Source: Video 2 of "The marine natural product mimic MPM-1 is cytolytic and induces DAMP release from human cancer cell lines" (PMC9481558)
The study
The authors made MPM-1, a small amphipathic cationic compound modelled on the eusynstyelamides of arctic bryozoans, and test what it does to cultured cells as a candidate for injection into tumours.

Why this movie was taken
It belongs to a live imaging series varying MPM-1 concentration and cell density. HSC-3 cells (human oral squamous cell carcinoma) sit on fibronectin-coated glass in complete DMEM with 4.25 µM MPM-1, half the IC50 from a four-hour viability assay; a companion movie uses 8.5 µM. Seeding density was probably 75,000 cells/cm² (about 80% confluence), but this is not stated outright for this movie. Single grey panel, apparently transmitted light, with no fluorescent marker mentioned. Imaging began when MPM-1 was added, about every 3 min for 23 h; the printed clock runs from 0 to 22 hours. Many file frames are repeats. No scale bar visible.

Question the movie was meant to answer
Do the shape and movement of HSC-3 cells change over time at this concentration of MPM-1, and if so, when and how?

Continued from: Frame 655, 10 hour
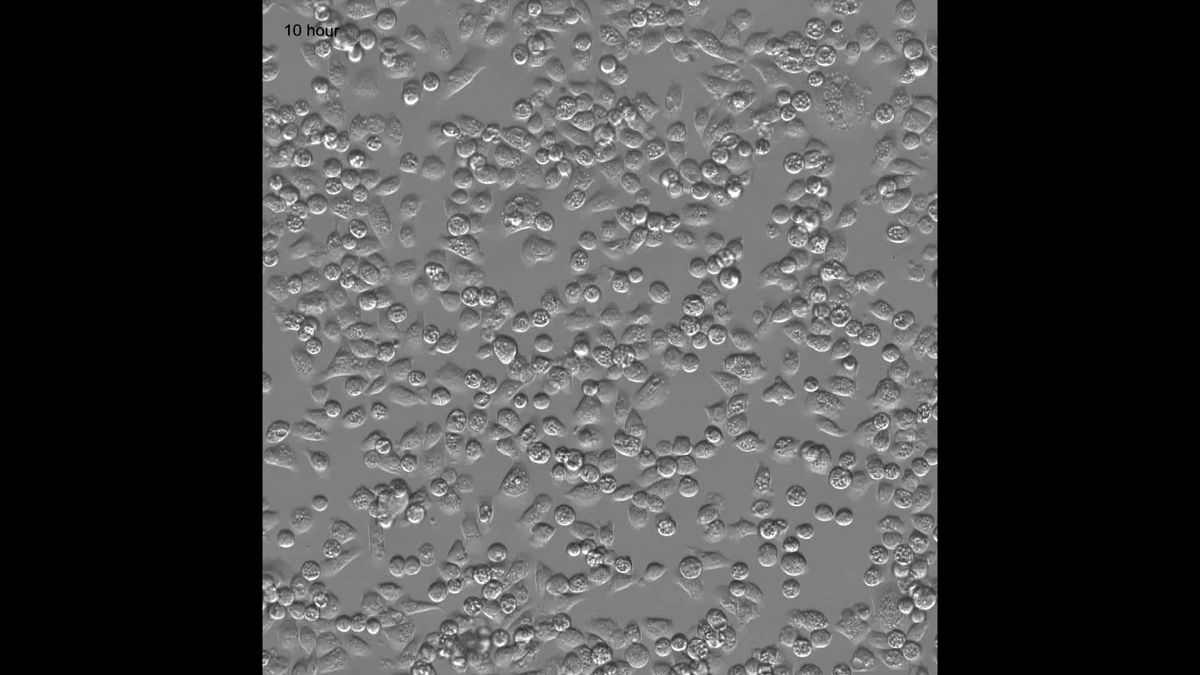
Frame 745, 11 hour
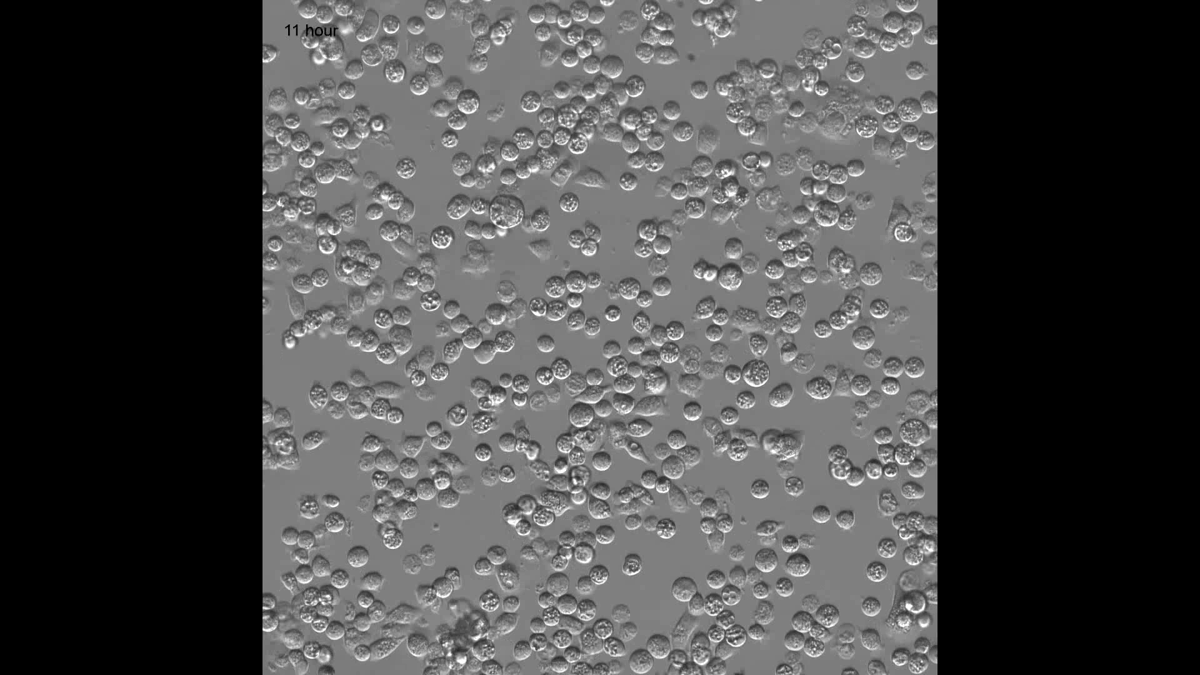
HSC-3 cells now lose their spread shape across the population, the broadest change so far. Spindle and polygonal cells dwindle progressively from early in the interval, and by its end most cells are domed, many coarsely granular, with little visible spreading. Isolated cells round as well as touching ones, so ordinary clustering no longer explains the retraction well. Failing integrin grip, with actin protrusion no longer opposing cortical tension, probably does; falling ATP or calcium entry after MPM-1 damages membranes could cause this, but culture deterioration cannot be excluded without an untreated control.

The large vacuolated cell stays broad until mid-interval, then quickly draws into a smooth, vesicle-filled sphere, so its edge retracts without bursting. One refractile clump comes apart by mid-interval, probably as its contacts weaken or members detach.

Pale, granular bodies and small specks become more common, suggesting that some cells have lost their contents or fragmented. Most others keep smooth outlines and change neighbours, but with few protrusions this may partly be passive drift.

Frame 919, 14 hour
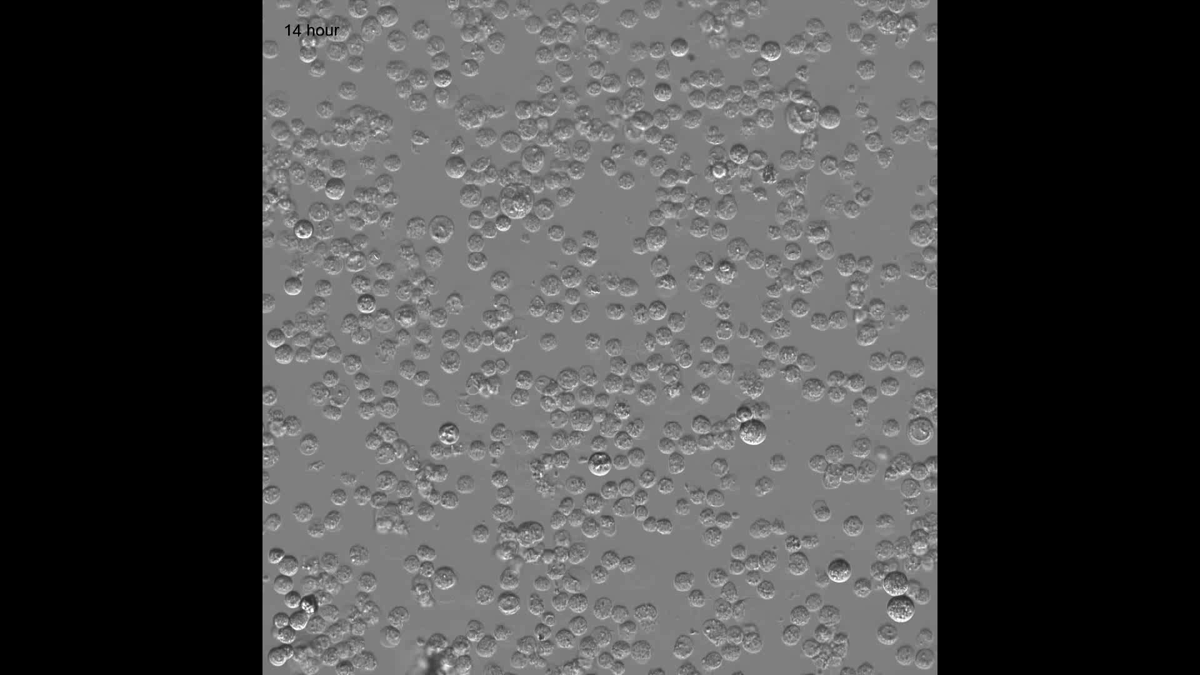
HSC-3 cells now die en masse, and the pattern looks lytic. Up to about 12 hours nearly all finish rounding but stay refractile; then, from about 12 to 14 hours, one after another turns pale and flat in contrast, until only scattered cells keep their relief. Sharp, refractile cells sit beside pale ones, so focus cannot explain it. Plasma membranes probably become leaky, letting cytosolic protein escape and the refractive index fall towards that of the medium. Granular ghosts and nuclei remain, mostly whole, without the widespread fragmentation expected of classical apoptosis.

The large vacuolated cell stays refractile until about 13 hours, then pales between one image and the next while becoming about a tenth wider, and shrinks slightly afterwards. The very flat, granular cell was still intact: only after 12 hours does it pull in its margin and dome up into a large refractile sphere, which pales abruptly at about 14 hours, also about a tenth wider. Sudden swelling with loss of contrast fits osmotic water entry through a failing membrane.

The ghosts barely move late on, so crawling has essentially ended. Half the four-hour IC50 therefore delayed death rather than sparing cells. Rounding came before leakage, suggesting slow injury, perhaps to lysosomes or ATP supply, though MPM-1 causation still needs an untreated control.

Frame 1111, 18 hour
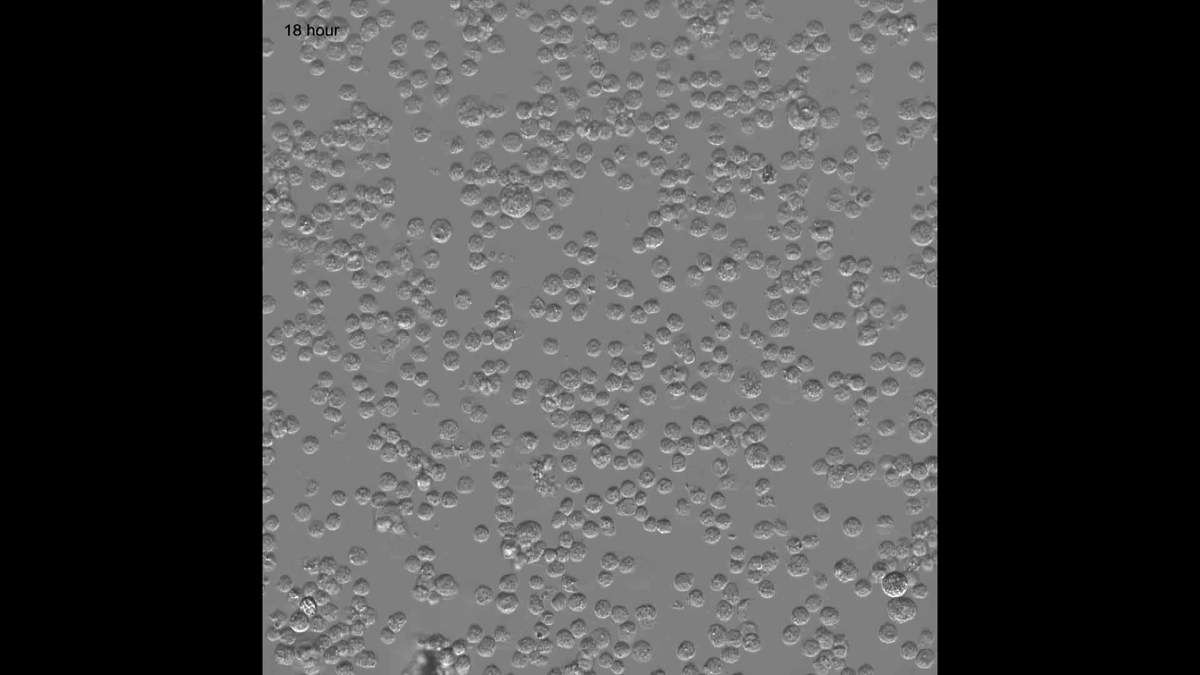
The last holdouts among the HSC-3 cells now fail one by one, so death is finishing rather than spreading. Of the scattered cells that were still refractile at 14 hours, many pale by about 15 hours, the large cell at the end of a chain holds its relief until shortly before 16, and several more go by about 17; one large cell and part of a small group still keep their relief at 18. Each leaves a granular body in place, as expected when a leaky membrane releases soluble protein while nucleus and organelle remnants stay behind. The chain-end cell's remnant is slightly smaller than the cell was, which fits loss of contents.

Several late survivors are large. A lower membrane-to-volume ratio, or more reserves, might slow their failure, but that is a guess, since small cells also persist.

The ghosts keep their outlines and shift only slightly, probably drifting. No cell respreads or visibly divides, so unlike the early retraction, this rounding has become irreversible.

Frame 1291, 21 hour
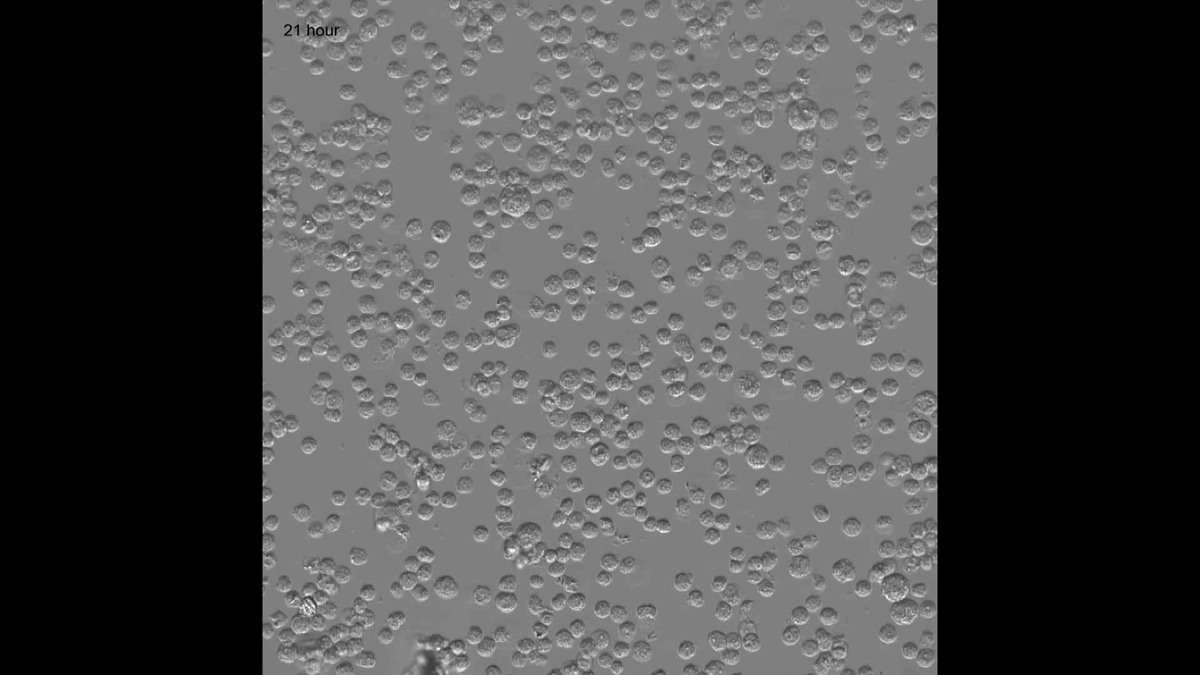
The last clear holdouts among the HSC-3 cells lose their barrier one after another, leaving almost no cell that still looks intact. The large refractile cell near the edge holds its relief through the 18-hour mark, turns pale and coarsely granular by about 19 hours, then fades more slowly. It becomes no smaller, and if anything slightly broader, which fits water entering through a leaky membrane as soluble protein escapes, with granules and organelle remnants left behind. In the small surviving group, a domed cell stays refractile until about 19 hours and pales by 20.

This second cell is smaller yet outlasted the large one, which weakens my guess that size delays failure. Its strongly patterned neighbour keeps its contrast, but contrast alone cannot show whether it is alive or a dense corpse.

Elsewhere the ghosts stay in place and mostly whole while loose fragments drift between them. With no respreading, crawling or division visible, the population's collapse is essentially complete.

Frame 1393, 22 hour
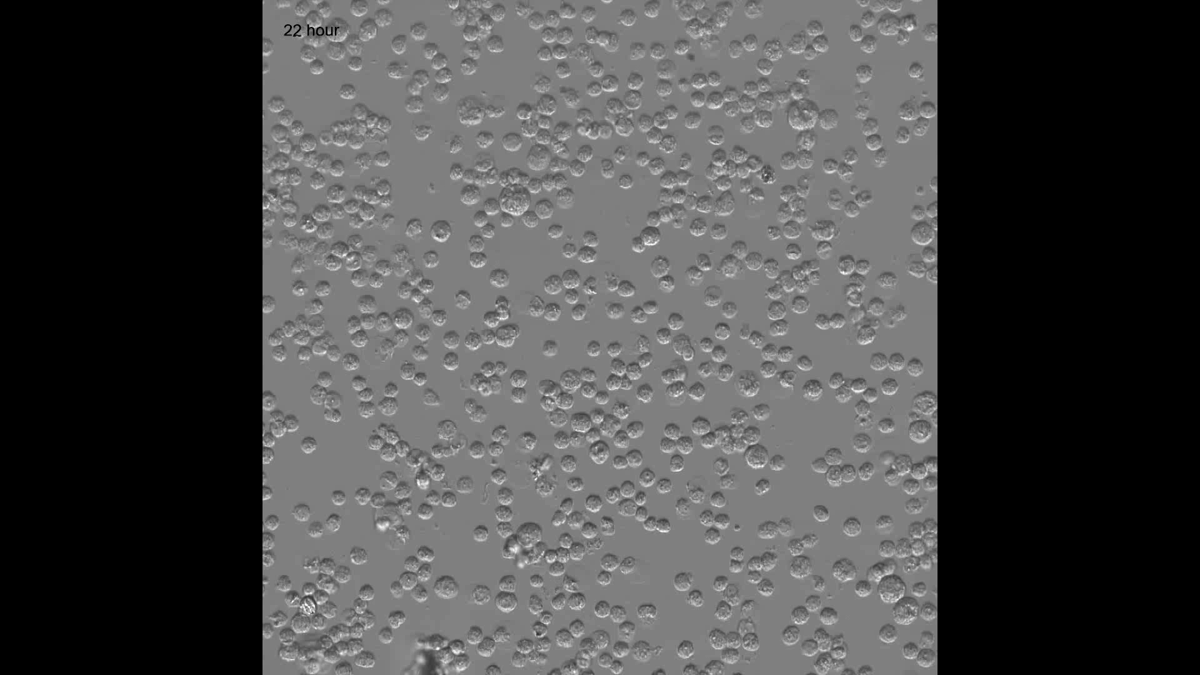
The HSC-3 population has reached its end state: over the final hour, no cell respreads, crawls or visibly divides, and the granular ghosts keep their outline and neighbours and, to within a few per cent, their size. With leaky membranes, ion gradients and ATP-driven actin turnover have probably run down, so little is left to change volume or generate force. Isolated ghosts now cover about a tenth less area than at 16 hours, a slow shrinkage that fits passive condensation of what is left, though a small change of focus could contribute. The large ghost near the edge and the one touching it shift slightly against each other, while loose fragments come and go between the cells, which fits settling and drift. The strongly patterned body in the last surviving group holds the same contrast and position throughout, favouring a dense corpse over a living cell, though only a viability dye could settle that.

The corpses stay whole and mostly in place without broad fragmentation, still fitting slow lysis better than classical apoptosis. At this concentration, then, the cells moved and changed shape for about ten hours, rounded up by about 12, and mostly leaked by about 14; attributing that to MPM-1 still needs an untreated control.

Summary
HSC-3 cells crawl by gripping fibronectin through integrins, pushing forward with actin and pulling with myosin, while an intact plasma membrane maintains their volume. At 0 hours, spread, spindle-shaped and rounded cells coexist. Many retract within the first hour, then respread, and cover the most substrate at about 2 hours. Until about 10 hours most cells keep crawling, clustering and dispersing, but granular and vacuole-filled cells become steadily commoner and a few fail. Lanes widen between about 8 and 10 hours, and spreading is lost across the population from about 10 to 12. From about 12 to 14 hours most rounded cells turn pale and granular; large cells that could be followed became about a tenth wider as they paled, within one image interval, so their membranes probably failed osmotically and released cytosolic protein. Scattered holdouts pale by about 20 hours, and by 22 almost only motionless, mostly whole ghosts remain. Probably, MPM-1 slowly damaged lysosomes or other organelles, adhesion and energy supply failed, then the plasma membrane gave way; the movie shows the sequence, not this mechanism.

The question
Yes, shape and movement change, and the movie answers when and how clearly. The 0 and 2 hour frames show a mixed, attached population, and the frames between them show retraction and recovery. The 5 hour frame still shows spread and elongated cells, now with more granular ones, and the intervening frames show crawling. Spreading fails between about 10 and 12 hours. The 14 hour frame shows round, mostly pale cells and the 22 hour frame their ghosts, many in the same places. Crawling fades during rounding, when active movement is hard to tell from drift, and has essentially ended by 14 hours. In the companion movie at 8.5 µM the same order runs much faster: most cells are round by about 3 hours and most are pale by about 5, without the recovery or the long motile phase. That dependence on concentration supports MPM-1 as the cause of the late rounding and lysis, but neither movie has an untreated control, so the early retraction, seen in both, could still be handling.

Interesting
Rounding precedes the loss of refractility by up to a few hours, after a long motile phase. Adhesion or energy supply may fail before the plasma membrane does. The order is well supported and holds at both concentrations; the cause is uncertain. Imaging propidium iodide entry with mitochondrial potential, ATP and calcium reporters, beside untreated cells, would test it.

Scattered cells, some large and some small, stay refractile for hours after neighbours fail. Uptake, membrane composition, cell cycle stage or repair could differ; one small cell outlasting a large one argues against size alone. I am confident of the spread in timing, not its basis. A fluorescent MPM-1 analogue with a cell cycle reporter would help.

Cells fill with granules and vacuoles for hours before mass death; one vacuolated cell collapses shortly before 5 hours, while another lasts until about 13. Swollen endolysosomes are the likeliest reading, because MPM-1 is thought to be lysosomotropic, and close relatives enlarge HSC-3 lysosomes and are partly countered by bafilomycin (PMC10098121). Some cells were granular at 0 hours, so prior stress contributes too, and my confidence is moderate. Cells at 8.5 µM show much less of this before they pale, so it may need time, or death there may take a faster route. LysoTracker, galectin-3 puncta and bafilomycin at both concentrations, with controls, could separate these.

